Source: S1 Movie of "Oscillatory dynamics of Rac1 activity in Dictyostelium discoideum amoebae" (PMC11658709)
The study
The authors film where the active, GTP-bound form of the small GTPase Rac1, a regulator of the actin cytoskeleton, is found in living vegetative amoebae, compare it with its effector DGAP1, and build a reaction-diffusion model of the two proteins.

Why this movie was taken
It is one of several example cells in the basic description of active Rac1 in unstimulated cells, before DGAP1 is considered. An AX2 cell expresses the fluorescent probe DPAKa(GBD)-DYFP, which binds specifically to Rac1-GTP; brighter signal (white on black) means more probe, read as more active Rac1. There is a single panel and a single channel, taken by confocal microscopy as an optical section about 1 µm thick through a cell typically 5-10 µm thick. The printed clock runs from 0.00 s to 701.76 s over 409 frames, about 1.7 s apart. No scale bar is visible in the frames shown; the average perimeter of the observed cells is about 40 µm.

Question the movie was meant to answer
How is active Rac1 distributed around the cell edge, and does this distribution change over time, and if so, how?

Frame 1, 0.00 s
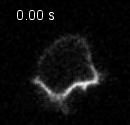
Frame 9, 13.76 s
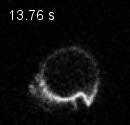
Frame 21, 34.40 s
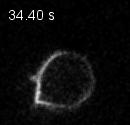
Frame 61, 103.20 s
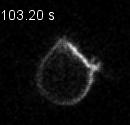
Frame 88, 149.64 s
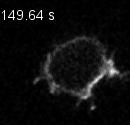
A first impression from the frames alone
Travel resumes in the same rotational sense after polarity nearly vanishes, as if the amoeba keeps a handedness or a hidden phase. Frames: every sustained sweep of the Rac1-GTP domain runs in one sense. That includes the sweeps after the two-domain episode (about 178-205 s) and after probe became almost even around the edge (about 455-461 s). Read by eye, the new front at 480 s lies about 150 degrees ahead of the stalled front at 440 s in the usual sense. That is roughly where uninterrupted turning at about 150 s per turn would have put it, within a wide error. Established knowledge: a symmetric reaction-diffusion ring has no preferred direction, and a full reset should allow reversal. Inference: a slower variable may survive the loss of visible polarity and set both direction and position. It could be a refractory inhibitor trailing the domain, residual cortical actin or myosin, or adhesion asymmetry. Alternatively, the cell may be intrinsically chiral. Only two interruptions occur, so two same-way restarts could be chance.

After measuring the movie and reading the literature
New Rac1 patch overlaps the old before same-way restart
In one amoeba a patch of active Rac1 keeps circling the same way after two muddled moments, but in both moments an old and a new patch overlap, so the pattern was never erased; why the direction was kept is only partly explained.

A band of active Rac1 circles this amoeba clockwise on screen for nearly 12 minutes, at about 2.1-2.7 degrees per second. First-harmonic polarity weakens twice, at about 180-235 s and 455-470 s, and the main band goes on clockwise after both (2 of 2, one cell). That much of the first reading holds.

The pattern was not erased. In both episodes an old and a new arc coexist and the vector average cancels; at 450-471 s the edge still varies about fourfold. In both, the old arc creeps counter-clockwise at 0.6-1.1 degrees per second, so not all movement has one sense.

The phase match is weak. Extrapolating from 240-410 s misses by 37 degrees at 485 s and 46 at 520 s; from 0-410 s by 89 and 108. A miss under 50 degrees occurs about 28% of the time by chance. Two edge measures differ by about a full turn across the null. A new arc opposite the old one would land in the same place.

Why was direction kept? I tested whether the wave simply enters the longer-rested side, and this only partly held. Edges rarely enter membrane rested under 20 s (4 of 61 in S1). But with rest of at least 40 s, clockwise edges still advance more often than counter-clockwise ones in the rotating cells (S1 42/59 against 6/16, S7 16/27 against 1/8), though not consistently in three oscillating cells. The first handover fits the rest account at 7 of 7 thresholds; the second fits at 3, contradicts it at 2, and is uninformative at 2. Ordinary wave recovery plus front/back asymmetry is my preferred account, by inference. A separate slow memory is unproven and chance remains possible.

Fixed handedness is unlikely. The three rotating movies run clockwise, but Fig 7B shows one cell switching from clockwise to counter-clockwise, as the paper's deterministic model also does, and S7 Fig A appears counter-clockwise. Maeda and colleagues saw a vegetative cell switch from right- to left-handed rotation, with patterns lasting 10-20 minutes, so several same-way turns are expected. The published clockwise migration bias, 0.8 degrees per minute, is far slower.

The source reports rotation, transitions and a two-maximum intermediate, but no same-way restart or phase test in the passages read. This is a small new example of known wave behaviour. A real test needs many handovers scored against local rest time, with DGAP1 or myosin imaged alongside.

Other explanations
1. Chance, about 20%. Two same-way restarts have probability 1/4; the phase match about 0.28. Not excluded.
2. Slow memory beyond visible activity (residual actin, myosin, adhesion), about 15%. For: rest-matched CW bias in S1 and S7 and the threshold-dependent second handover leave room for another variable. Against: the old arc persists in 2 of 2 episodes, so no gap in visible pattern must be bridged; the new arc (about 267-270 deg) also lies near the antipode of the remnant (252 deg), so its position needs no clock.
3. Fixed intrinsic chirality, about 5%. For: S1, S2 and S7 movies all CW as displayed (3 of 3 rotating), Figs 1A and 2A CW (probably the same cells as S1 and S7, not counted); a weak CW migration bias is published. Against: Fig 7B, one cell switching CW to CCW; S7 Fig A CCW by eye; CCW tracks in S4; remnants here creep CCW; published bias 0.8 deg/min vs about 144 deg/min here. Image mirroring undocumented.
4. Focus artefact, low. Mean edge signal drops to 58-62 at 418-445 s from about 85, before the null; outline stays sharp and radius near 32-33 px apart from brief segmentation spikes. A z-shift could dim the edge but not make the later travel.

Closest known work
Nearest: PMC2581918 (Maeda 2008; opened): shape rotation and oscillation in vegetative and starved Dictyostelium, patterns lasting 10-20 min, one vegetative cell switching right- to left-handed. Same behaviour at the shape level; no Rac1, no handover or phase test.
PMC11658709 (source; opened): same waves, with rotation and reversal, but not this restart.
PMC6432713 (Ras/PIP3 waves; opened): excitable travelling waves on the cell edge, refractoriness described as a property of excitable systems; drug-treated cells.
PMC3310873 (Cooper 2012; opened): excitable cortex with local memory that raises excitability, unlike the low re-entry seen here.
PMC5736583 (opened): CW migration bias of about 0.8 deg/min in Dictyostelium; a different and far slower quantity.
Left as new: only the description of two overlapping-domain handovers in one rotating cell after which rotation sense was kept.

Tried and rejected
Phase extrapolation as a clock: misses -12 to -108 deg at 485-520 s by window and time, with later drift.
Unwrapped phase at 450-475 s: ill-defined.
Rest time as the sole cause of direction: rejected as stated, because rest-matched edges still differ by side in S1 and S7 and the second handover depends on threshold.
Chirality from movie senses: CCW cases exist.
Splice or tracking jump: none seen at the handovers in the frames and centre track viewed.
Not done: simulating the paper's equations; timing Fig 7B's reversal against rest time.

